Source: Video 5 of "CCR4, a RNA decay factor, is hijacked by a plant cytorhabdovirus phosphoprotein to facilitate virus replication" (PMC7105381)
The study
The authors study the phosphoprotein (P) of barley yellow striate mosaic virus, a plant cytorhabdovirus spread by planthoppers, and its relation to the host mRNA deadenylase CCR4 and to processing bodies, the cytoplasmic sites of mRNA turnover. Proteins are expressed transiently in Nicotiana benthamiana leaves by infiltration with Agrobacterium.

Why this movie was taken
It shows live leaf epidermal cells co-expressing two tagged proteins. Green is GFP-P, the viral P protein fused to GFP. Red is DCP1-mCherry, a decapping protein used as a marker of processing bodies. No complete virus is described in this sample. Single merged confocal panel, labelled GFP-P+DCP1-mCherry. The printed clock runs from 21:47:19 to 21:50:31, about 3.2 min; the methods give 3 s per frame for the videos. Imaging was probably 2 to 3 days after infiltration (not stated for this movie). Scale bar 2 µm according to the caption. Cell outlines and other organelles are not labelled.

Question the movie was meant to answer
Where are the green and red signals relative to each other, and what, if anything, changes in their positions over time?

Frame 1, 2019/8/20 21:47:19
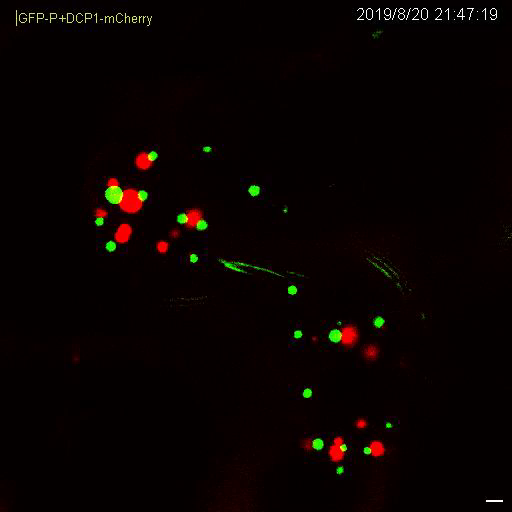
This leaf epidermal cytoplasm holds two kinds of protein-rich body. DCP1-mCherry marks processing bodies, membraneless condensates of mRNA and decay factors. In normal turnover, deadenylases such as CCR4 shorten the poly(A) tail, and DCP1 then helps DCP2 remove the cap. GFP-P is the viral polymerase cofactor, here without the complete virus. In other work this same P protein forms liquid-like granules in N. benthamiana that recover after bleaching, fuse, and travel with the ER along actin (PMC8887900), so the round P bodies here are probably condensates too. Plant processing bodies are carried by myosin XI, which binds DCP1 (PMC8153422). The experiment asks whether P bodies ignore processing bodies, dock on them or merge with them.

At this moment P and DCP1 are mostly in separate bodies, but many are paired. Several P bodies abut DCP1 bodies, some DCP1 bodies have two P neighbours, and signal overlap is mainly a thin zone at the contact. One large P body in the densest cluster also carries some DCP1 signal, through either mixing or overlap in depth. Other P bodies are alone. The largest bodies are 2 to 3 µm across, big for processing bodies, perhaps from overexpression, though saturation may enlarge them. Thin streaks, with weak signal in both channels, could be fluorescent cell wall, fibres or moving bodies smeared by the scan. A single frame cannot separate stable docking from chance contact.

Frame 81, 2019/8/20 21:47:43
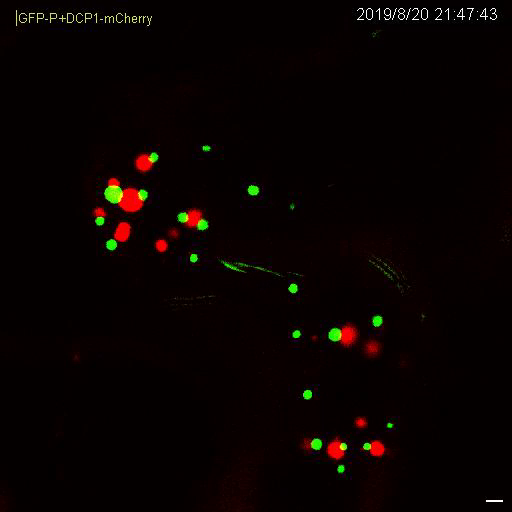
Like merges with like here, while P and DCP1 stay apart. In the lower cluster a small DCP1 body is absorbed by its larger neighbour within about 3 s, leaving one rounded body with its P partner still attached. In the middle group, a small P body touches the large P body of a P-DCP1 pair by 21:47:22, stays joined as a bud for about 12 s, then disappears into it by 21:47:37. Fusion and rounding suggest both bodies are liquid-like, with surface tension driving coalescence, though a lobe slipping out of focus could mimic part of this. A two-lobed DCP1 body in the densest cluster changes more slowly: its side notches smooth into an oval outline, but its length stays about 2.3 to 2.4 µm.

The pairs last the full 24 s without visible mixing, which favours adhesion between immiscible condensates over chance contact. Most bodies shift only a few tenths of a micrometre, so streaming is weak here and they are probably confined.

The streaks stay in place, so they are a fixed structure; their signal in both channels favours autofluorescent wall over P-coated fibres.

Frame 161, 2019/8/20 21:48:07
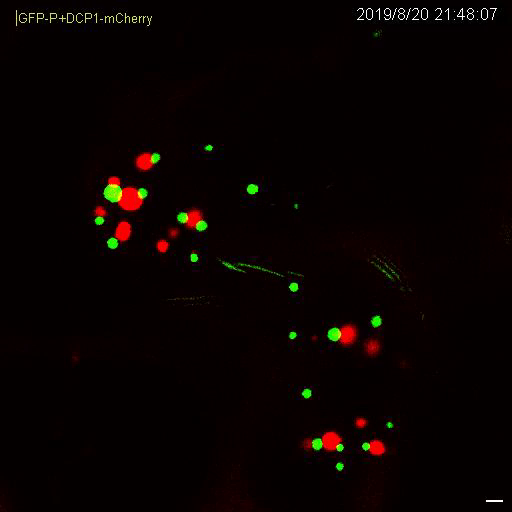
A processing body in the lower cluster now joins a second P body without letting go of its first. From about 21:47:49 this DCP1 body, which had absorbed its neighbour earlier, creeps about 1 µm and closes a gap of some 0.8 µm to the P body that already has a dim DCP1 neighbour, making a P-DCP1-P chain. Its small original P partner stays attached, but its contact point shifts around the DCP1 surface, from the side to the lower edge. That fits adhesion across a mobile interface, although rotation of the pair would look similar. The slow move could be weak cytoplasmic flow, cytoskeletal pulling or capillary attraction; one event cannot separate these.

The other pairs have now lasted 48 s, still without visible mixing. The oval DCP1 body in the densest cluster relaxes only slightly, from about 1.4 to 1.3 times as long as wide. That is far slower than the lower fusion, so it may be more viscous, tethered, or two bodies overlapping in depth.

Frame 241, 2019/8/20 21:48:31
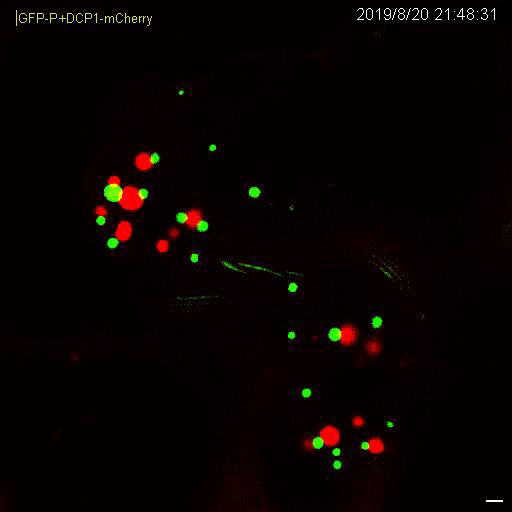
Contact between P bodies and processing bodies proves reversible. In the lower cluster, the small original P partner slides to the lower edge of its DCP1 body by about 21:48:10, barely touches it at 21:48:13, and is clear of it by 21:48:19. A gap of roughly 0.5 µm then remains. The DCP1 body moves about 0.6 µm the other way, pivoting around its newer P partner, which stays attached, so the P-DCP1-P chain is down to a pair. The earlier shift in contact point now looks like the start of detachment. Weak adhesion overcome by flow or cytoskeletal pulling is probable, but the two may only have overlapped in depth.

The freed P body also ends closer to a lone P body, without touching it.

Other pairs now persist for 72 s unmixed, so contact strength probably varies. The oval DCP1 body stays oval. A tiny P body appears above the upper cluster at about 21:48:19, more likely entering focus than newly assembled.

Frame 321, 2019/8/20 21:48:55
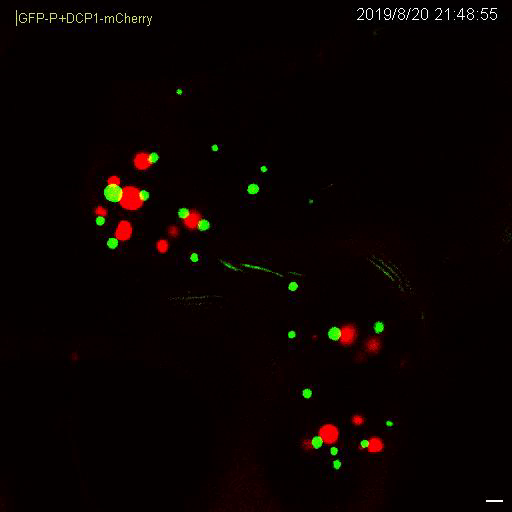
The P bodies here vary widely in mobility, and the few fast movers are all unattached. Near the lone P body beside the upper cluster, a small P body shows faintly by 21:48:43, then from 21:48:46 travels about 2.4 µm toward it in 9 s, brightening as it probably enters focus. A fainter P particle nearby jumps about 1.7 µm in the 3 s after 21:48:46, far beyond its usual steps. That burst suits actin-myosin transport or a local cytoplasmic current better than simple diffusion, though neither is labelled. At the far side, a free P body drifts toward a dim processing body, narrowing their gap from about 1.5 µm to 0.6 to 0.8 µm without touching.

Attached P bodies mostly stay put, but so do several free ones, which shift only 0.1 to 0.2 µm in these 24 s. Local cytoplasm therefore probably sets mobility, and docking is not shown to restrain it. One P partner of a two-P processing body slides about 0.7 µm around its surface without letting go, again suggesting a mobile interface. The P body that detached earlier has neither re-docked nor fused with its P neighbour, so nearness alone does not ensure either. The established pairs remain unmixed at 96 s.

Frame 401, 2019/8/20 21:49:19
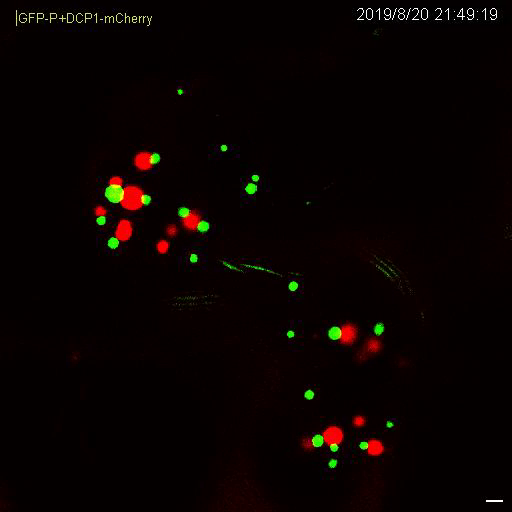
The small P body that detached in the lower cluster docks again on the same processing body, so contact here is reversible in both directions. From about 21:48:58 it edges upward while the DCP1 body swings back about 0.6 µm over it. They touch by about 21:49:07, some 50 s after separating, and then show a thin zone of shared signal without mixing. The newer P partner is left barely touching by 21:49:19, so the P-DCP1-P chain is restored only loosely. Weak adhesion with repeated chances to re-bind in confined cytoplasm fits this, although bodies pushed together by local flow, or partly overlapping in depth, could look similar.

Beside the upper cluster, the small P body creeps to within a few tenths of a micrometre of the lone P body, while another P body drifts about 1 µm toward them from the opposite side. Because the two converge from opposite sides, one shared flow cannot carry both; separate cytoskeletal pulls or local eddies are more likely. The near pair has not fused, and the established P-DCP1 pairs remain unmixed at two minutes.

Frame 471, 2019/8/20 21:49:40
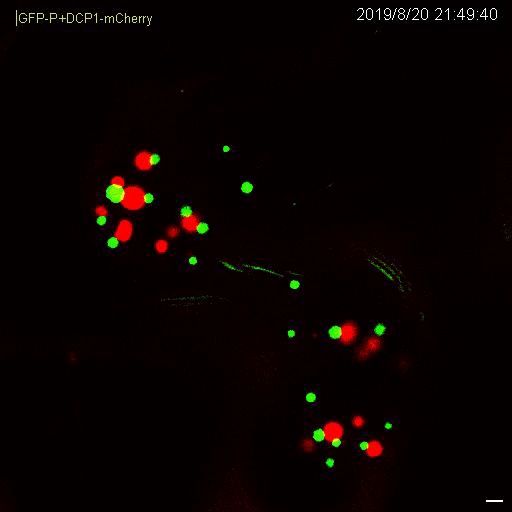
Like again merges with like. Beside the upper cluster, the small P body that had been creeping toward the lone P body closes the last gap from 21:49:25 and is joined to it as a bud at 21:49:34 and 21:49:37. By 21:49:40 only one round body remains. Its projected area is about a tenth larger than the lone body's was, close to what adding the small body's volume predicts. Fusion and rounding within about 3 s therefore fit a liquid-like P condensate better than the small body slipping out of focus, though one plane cannot prove it. Related work also reports fusion of this protein's granules (PMC8887900). The third P body nearby stays separate.

In the lower cluster, the loosened P partner moves back firmly against the bright processing body as it pulls away from its dim DCP1 neighbour, leaving that contact barely touching. The re-docked small partner overlaps its DCP1 body slightly more, restoring the P-DCP1-P chain. This exchange suggests weak, competing contacts shifted by local movement.

Long-lived P-DCP1 pairs remain unmixed after 141 s, so contact alone does not make the two proteins blend. The tiny P body above the upper cluster fades, probably leaving focus.

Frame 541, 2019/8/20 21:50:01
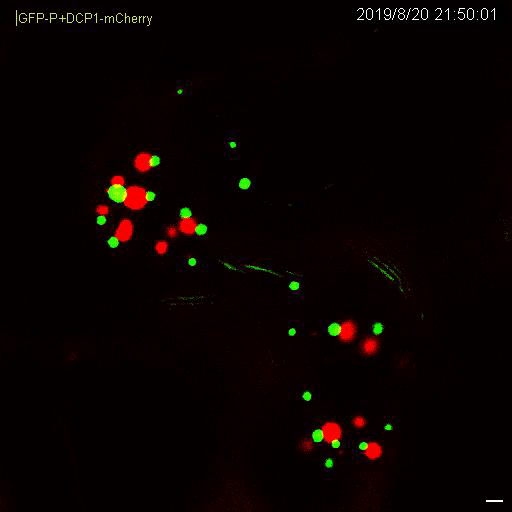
Processing bodies again fuse with each other. Beside the free P body at the far side, a dim two-lobed DCP1 body is still elongated at 21:49:55, about twice as long as wide, but by 21:50:01 it is a single, nearly round, brighter body. It lies between the former lobes, nearer the brighter one, as expected when a larger drop takes in a smaller one. Rounding within about 6 s suggests a liquid-like condensate driven by surface tension. The dimmer lobe could have left focus, but the summed signal does not fall, which favours fusion. The nearby P body stays roughly half a micrometre away, so P contact is not needed for DCP1 bodies to merge.

By contrast, the oval DCP1 body in the densest cluster is lengthening, from about 2.3 µm a minute and a half ago to 2.7 µm, so it is not relaxing like a simple drop. A second body behind it coming into focus, or pulling, could explain this. A P body at its lower end, separated by about 0.3 µm at the start, now touches it with a trace of shared signal, so new docking can also form slowly.

The lower P-DCP1-P chain holds, and the established pairs remain unmixed at 162 s. The tiny P body above the upper cluster brightens again in place, supporting a focus change over disassembly.

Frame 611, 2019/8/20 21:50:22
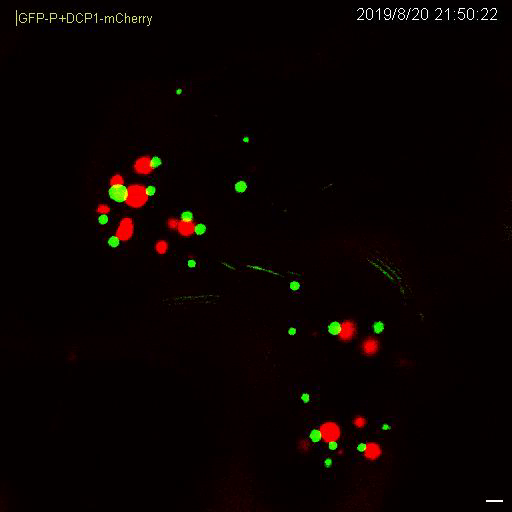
Free P bodies now disperse instead of meeting. Beside the upper cluster, the small P body moves about 1.8 µm by 21:50:13 and then stalls, while the P body thought to have fused earlier creeps about 0.6 µm the other way. Their differing directions and timing again point to separate cytoskeletal pulls or local eddies.

In the two-P group, a dim processing body that has been creeping toward the bright one for over a minute closes the last gap by about 21:50:10. They stay in apparent contact for some 12 s, to 21:50:22, without fusing, unlike the earlier rapid mergers. The dim body is probably in another focal plane, so they may only overlap in depth. The upper P partner, which has slid nearly 100 degrees around the bright DCP1 body since the start, now overlaps it slightly more, widening the shared zone without mixing.

In the densest cluster, a small P partner slides about half a micrometre around its DCP1 body, again suggesting mobile adhesion. The lower P-DCP1-P chain loosens slightly at both contacts. Established pairs remain unmixed at 183 s.

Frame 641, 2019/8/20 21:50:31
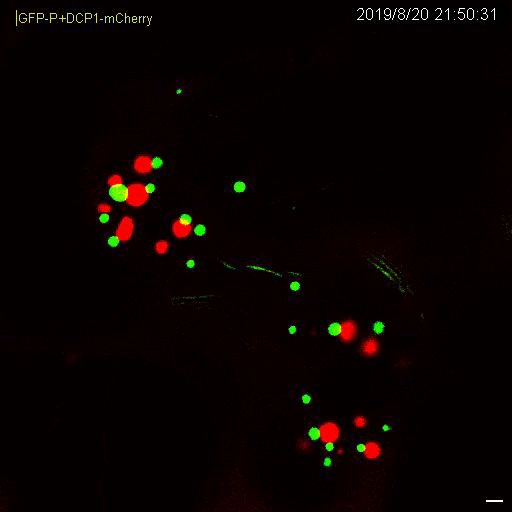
Processing bodies fuse once more, this time while a P body stays docked. In the two-P group, the dim DCP1 body and its bright neighbour share one outline by 21:50:25 and form a single nearly round body by 21:50:28. Its centre ends about 0.5 µm toward the dim partner and its outline shrinks from the joined pair's, as coalescence predicts, so my suggestion that they only overlapped in depth now looks less likely. A contact of about 12 to 15 s before rounding within 6 s fits a film that must drain or break first. The dim body could still have left focus.

The upper P partner keeps its contact with the merged body, now overlapping it more, but the side partner stays where it was and is left behind a gap of about 0.3 µm, so fusion can probably pull a weak contact apart.

The small P body that had stalled beside the upper cluster is gone within 3 s, probably out of focus or carried away. Most established pairs end unmixed after 192 s: like fuses with like, while P and DCP1 mainly dock, slide and release, as expected of immiscible, weakly adhesive condensates. Rabies virus factories and the stress granules touching them likewise stay distinct in other work (PMC5066959).

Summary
The leaf cell keeps viral P and the decapping protein DCP1 in separate, probably liquid-like bodies that adhere to each other but mostly do not mix. Many are already paired at 21:47:19. Like merges with like: DCP1 bodies appear to fuse by 21:47:22, 21:50:01 and 21:50:28, and P bodies by 21:47:37 and 21:49:40, usually rounding within 3 to 6 s, though focus changes could mimic some of these events. P-DCP1 contact is looser. In the lower cluster a processing body gains a second P partner by 21:48:07, loses its small original partner by 21:48:19, and regains it by about 21:49:07. P partners also slide around DCP1 surfaces, one by more than 100 degrees in all, and a DCP1 fusion leaves another behind at 21:50:25 to 21:50:31. A few free P bodies move up to about 2.4 µm in 9 s, probably by cytoskeletal transport or local flow, but most bodies, free or docked, stay put for much of the time. Most established pairs last all 192 s.

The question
The movie answers this partly. P and DCP1 are mainly in separate bodies, many touching side by side with a thin zone of shared signal, and some P bodies alone; 21:47:19 and 21:50:31 both show this. Positions change through docking (21:48:07), release (21:48:19), re-docking (21:49:07 to 21:49:19) and sliding, while most pairs persist. I saw no P body merge fully with a processing body. One focal plane cannot exclude overlap in depth, and without a control lacking P or using an unrelated condensate, the movie cannot show that contact is specific. It also says nothing about CCR4, mRNA decay or infection.

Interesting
1. The largest P body carries a steady DCP1 signal across much of its area throughout, about twice that in other P bodies. DCP1 may partition into large P bodies, or a processing body may lie above or below. Confidence is low, because the P signal is saturated; z-stacks, single-label bleed-through controls and DCP1 photobleaching would separate these.

2. The oval DCP1 body in the densest cluster relaxes only slightly in the first minute, then lengthens from about 2.3 to 2.9 µm, while others round within seconds. It may be viscous, tethered or pulled, or a second body may be coming into focus behind it. Many DCP1 bodies, including isolated ones, slowly look larger, which favours a focus drift as part of the cause. Confidence that it fails to round is high, but low for the cause. Half-body photobleaching and three-dimensional imaging would test it.

3. P-DCP1 contacts slide, break and re-form, suggesting a weak molecular bridge, perhaps through CCR4, that lets P bodies sample processing-body factors. Confidence is moderate for reversibility, low for the bridge. CCR4 silencing, P mutants that cannot bind it, and actin disruption, with contact lifetimes measured in 3D, would test this.

